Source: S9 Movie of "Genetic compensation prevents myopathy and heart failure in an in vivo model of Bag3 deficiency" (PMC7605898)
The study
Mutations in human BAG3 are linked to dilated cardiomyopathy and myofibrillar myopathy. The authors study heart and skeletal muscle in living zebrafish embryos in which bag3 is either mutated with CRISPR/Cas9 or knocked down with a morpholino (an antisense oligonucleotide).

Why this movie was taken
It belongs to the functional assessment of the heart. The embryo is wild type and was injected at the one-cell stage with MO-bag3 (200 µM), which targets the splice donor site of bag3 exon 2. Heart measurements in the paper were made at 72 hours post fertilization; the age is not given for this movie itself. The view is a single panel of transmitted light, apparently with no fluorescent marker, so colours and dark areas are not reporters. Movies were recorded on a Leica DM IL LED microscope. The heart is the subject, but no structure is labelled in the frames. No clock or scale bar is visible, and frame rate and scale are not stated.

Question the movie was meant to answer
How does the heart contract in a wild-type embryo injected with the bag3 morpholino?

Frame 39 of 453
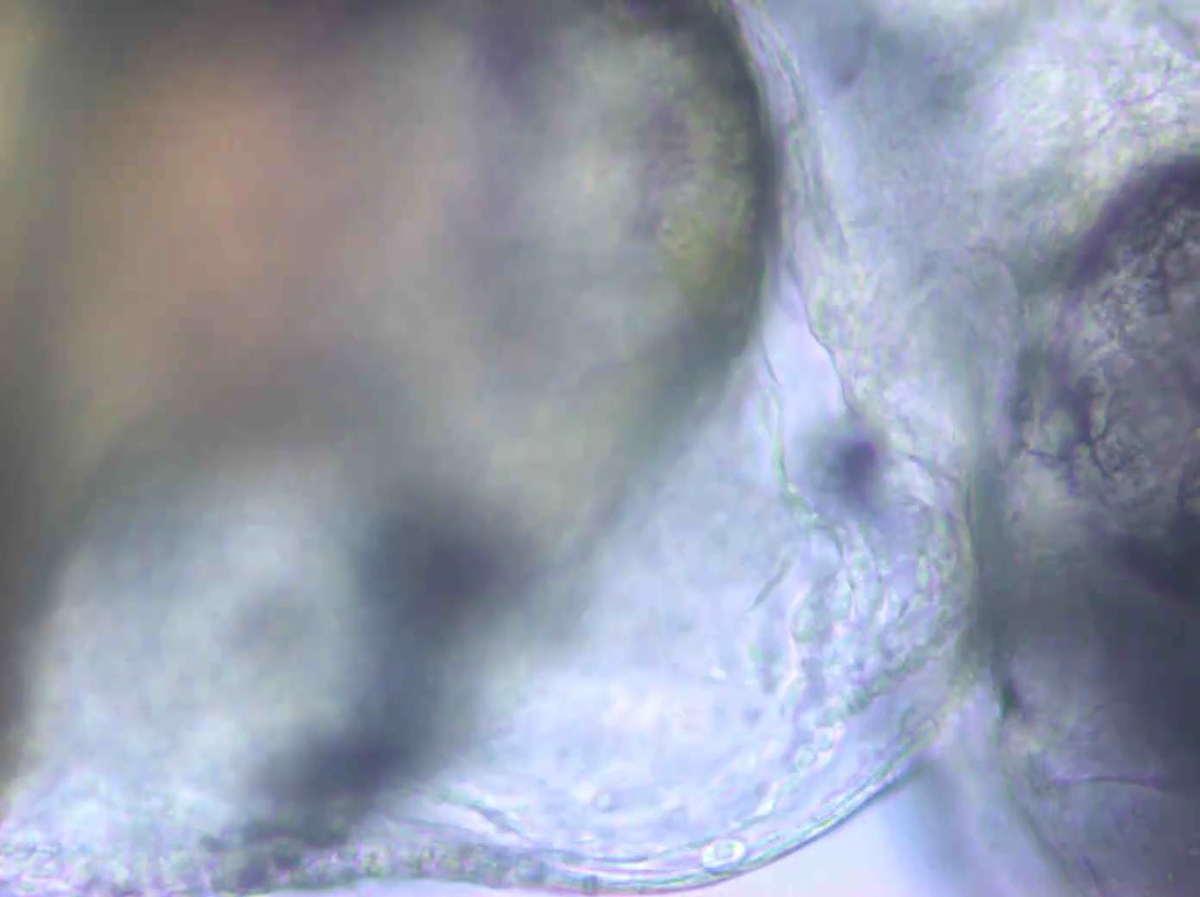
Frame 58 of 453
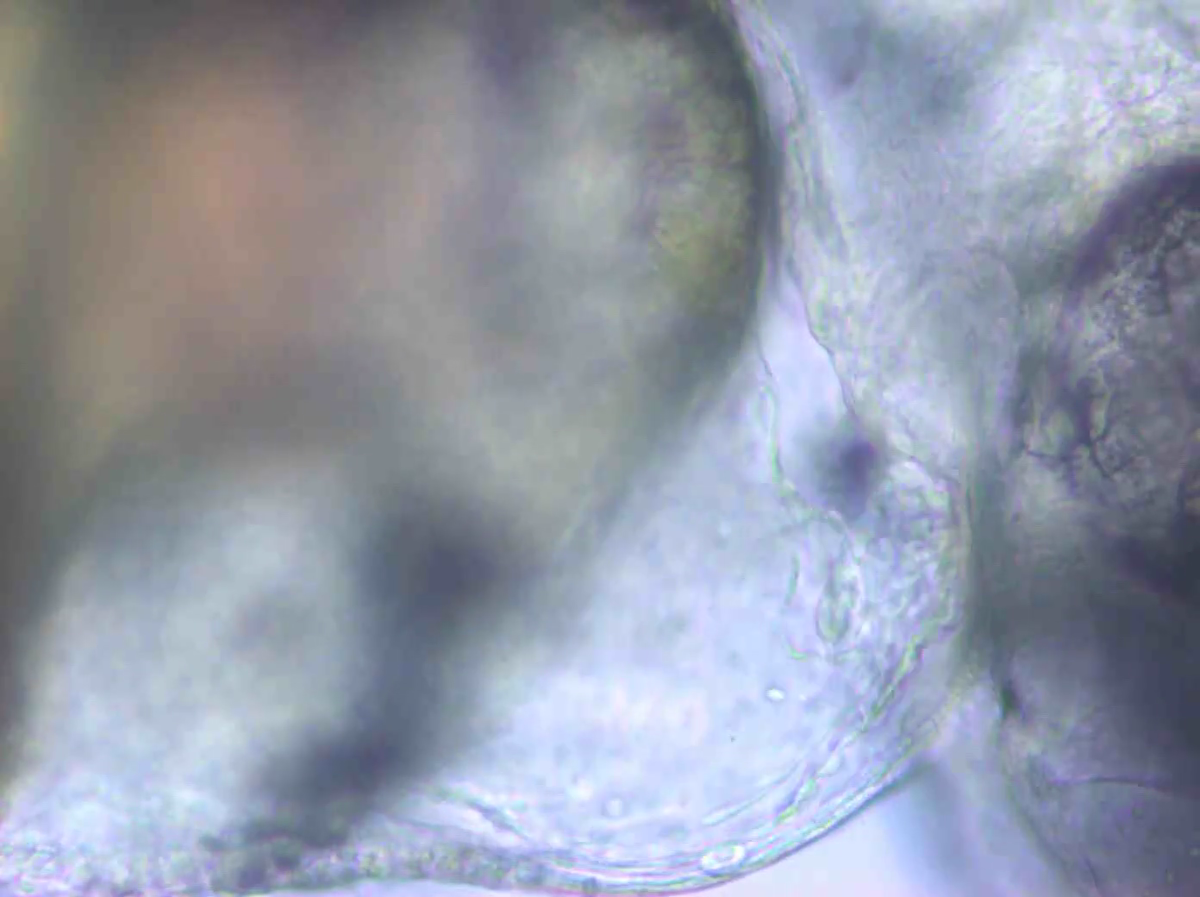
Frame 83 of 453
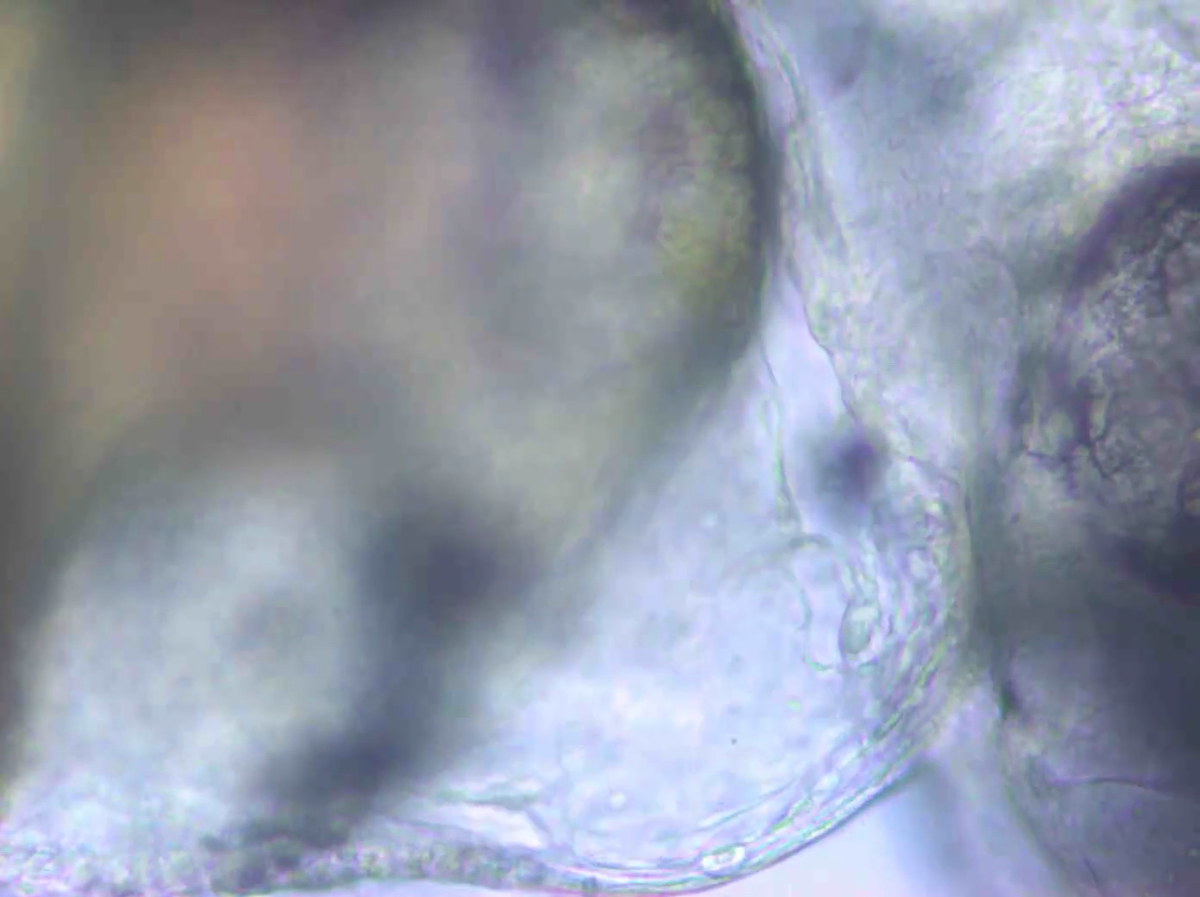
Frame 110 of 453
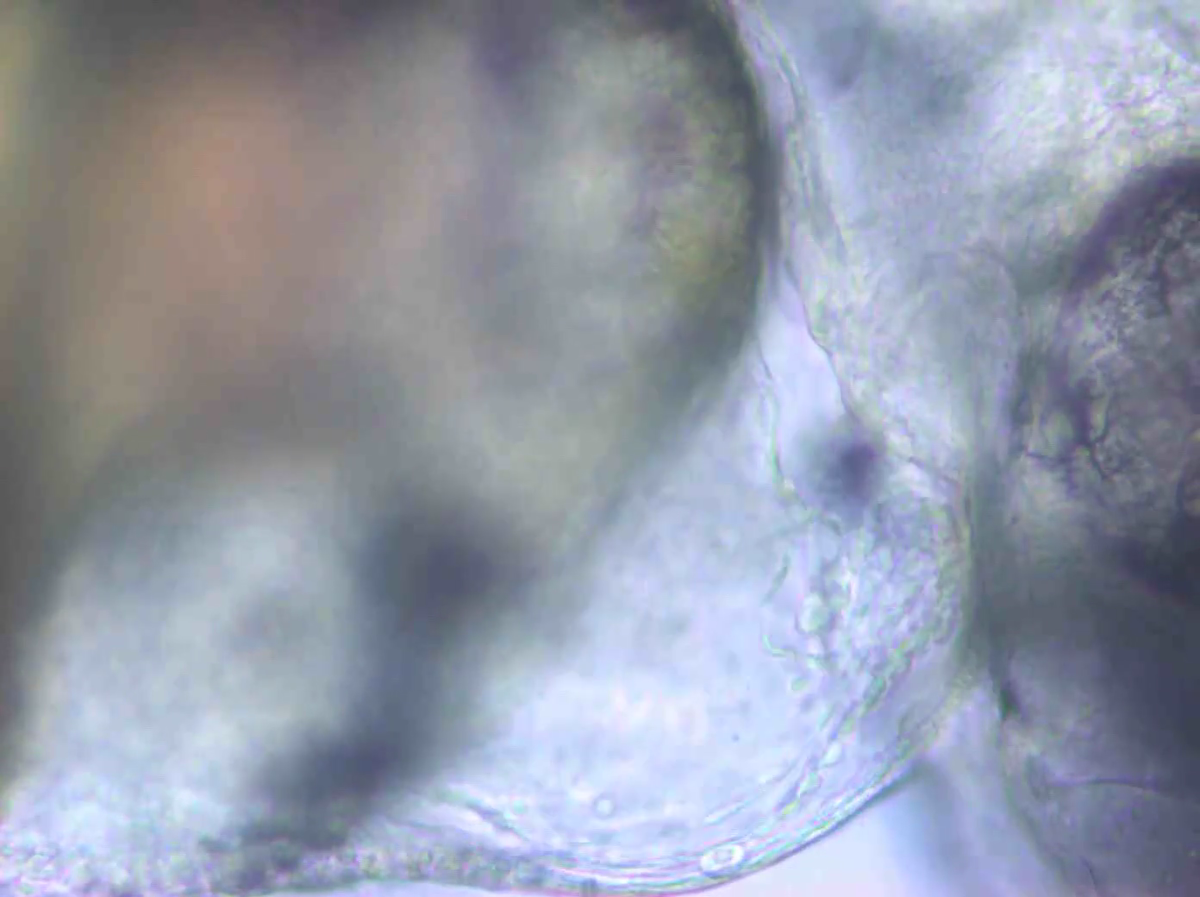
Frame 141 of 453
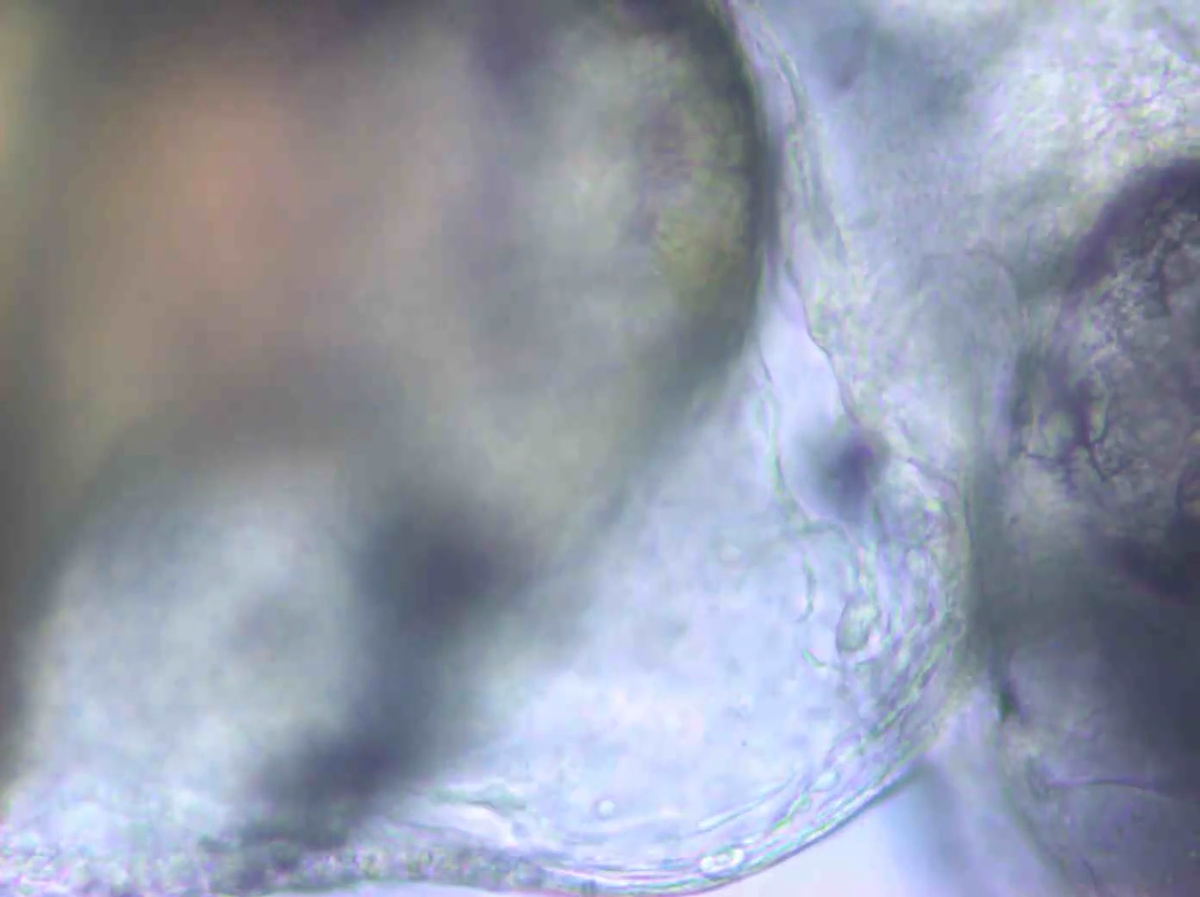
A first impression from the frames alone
The yolk-side bulge and the beaded wall are fullest together, just after the strand straightens. Seen: at about 26, 84, 143-149, 207, 265, 323, 381 and 440-445 the strand is straight, a thin outline bows toward the yolk and the beaded wall lies against the pericardial lining. The wall then retracts while the outline is still wide (91, 155, 272, 335, 388). Established: atrium and ventricle normally fill and empty in alternation. Inference: the bulge may be the canal side of the ventricle, filled by contraction of a stretched atrium or inflow wall. It may instead be an atrium that has not emptied when the ventricle shortens, or a tilt of the whole heart. If it is atrium, this is abnormal coordination; if it is ventricle, the anatomy is strongly stretched.

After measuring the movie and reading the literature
Weak heart appears to beat in normal order
In one zebrafish embryo with a failing heart after bag3 knockdown, movement along the heart's edge starts at the inflow end in every beat measured, so a bulge that looks like two chambers filling together is probably an ordinary heartbeat seen in a stretched heart.

What cannot be shown comes first. There is no chamber marker, only about nine images per beat, one focal plane, and one embryo of this genotype. Which chamber is which, and what causes the bulge, remain inference.

The embryo has a fluid-filled pericardial space with the yolk at left and the eye at right. The first reader saw a yolk-side bulge and a beaded wall fullest together just after a strand straightens. The repeating event is real: it recurs in each beat inspected after drift was removed. But 'the wall' is not one surface. At that moment the 54-66 degree stretch reaches outward in 7/7 beats and 44-56 degrees in 6/7, while the yolk-ward stretch has already withdrawn (84-96 degrees 7/7, 74-86 degrees 6/7). Against the reader, and against a simple version of my reading, the stretch nearest the head also withdraws (24-36 degrees 7/7). The outline, judged by eye, stays wide for one or two more images.

Does this mean lost alternation? The best evidence says probably not. Motion along the yolk-ward lining starts at the lower-left flap and passes stepwise toward the head in 6/6 beats; the bulge starts after the first two lining sectors in 6/6. The yolk is tugged 4-6 px toward the heart. The ordering stops at the head-side sectors, and the upper-right region is already moving earlier, probably in refill, so the ventricle's own onset is not timed here. I infer inflow first, canal and ventricle filled and pulled next, then ventricular shortening, at 0.6.

Comparators agree as far as measured. In S12, another failing heart, the venous-side band starts before the ventricular edge in 4/4 beats, though by only a fraction of an image. In S8, redness of the inflow and ventricle boxes alternates (r=-0.91). S10, S11 and S13 were not usable or not timed.

Whole-heart tilt (0.2) explains the head-most retraction well and is countered mainly by the staggered onsets and one beat in which the oval stayed still while the outline moved. An unemptied atrium (0.13) fits the persistent outline but not the early inflow-side retraction.

The paper plots slow rate and weak ventricular shortening and shows separate chambers in a fixed MO-bag3 heart, without atrial timing in the passages read. Inflow-atrium-ventricle order is established in zebrafish embryos (PMC3473062). What is left is a known order, probably kept in one distorted heart: low interest.

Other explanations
1. Tilt or translation of the whole heart as main cause: 0.2 (raised). For: head-most wall retracts in 7/7 beats while 54-66 degrees bulges in 7/7, as a rotation would give; oval and wall drift head-ward together in refilling. Against: staggered onsets along the lining, 6/6; in one beat (f261) the dark oval moved (-3,+3) px, NCC 0.81, while the outline moved about 30 px by eye. That contrast is one beat; the outline's own match failed (NCC 0.43).

2. Bulge is an atrium not emptied when the ventricle shortens: 0.13. For: outline stays wide one or two images while the wall retracts. Against: yolk-ward wall retracts before the bulge moves, 6/6. Not excluded without reporters.

3. Sampling, focus or reading artefact: 0.07. For: about 9 images per beat, held frames, focus blur, thin outline. Against: repeats in 6-7 beats with the same order; static head box has no order.

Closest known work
Nearest: PMC3473062 (opened). High-speed video of wild-type and isl1 mutant zebrafish embryos: contraction starts in the inflow region, continues in the atrium, then rapid ventricular contraction. Same: the order inferred here. Differs: no bag3 knockdown, chambers clearly visible. Left as new: only that the order looks kept in one MO-bag3 embryo, and a possible yolk-canal tug.
PMC7605898 (source, opened): same movie; rate and ventricular FS reduced, no atrial timing in passages read.
PMC1523202 (opened): cadherin2 mutant, enlarged pericardial cavity, disorganized chambers, irregular contraction; different gene, filling order not given in passages read.
PMC8284633 (opened): flow reversal across valves at 3 dpf, so brief overlap of filling and emptying is not by itself disease; flow, not wall, measured.
PMC6826022 (abstract only): adult bag3 cardiomyopathy.

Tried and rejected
Withdrawn from my first version: 'the bulge moves last'. Median motion time gave bulge 2.47 images, but that mixes outward and inward motion; by onset the bulge precedes the 69 degree sector in 5/6 beats. In a check the upper-right box also failed to order (SD 0.75; later than the bulge in one beat, about level with the lower-left lining in another), and the yolk came before the lower-left lining in 2/7 beats.
Withdrawn: 'the head-side wall is fullest'. Only 44-66 degrees is; 24-46 degrees is not.
Rejected: one wave along the whole lining. Template tracking of outline and strand tip failed at the fast images (NCC mostly 0.4-0.65). Optical flow used for direction only. PCA mixed drift and beat. In the 94-106 degree sector the wall radius was too noisy to show retraction.
S8 redness uses two fixed boxes by eye; S12 regions were also placed by eye, and its offset is small. S11 abandoned for coarse sampling. Searches found no paper on this traction; limited search, not proof of absence.

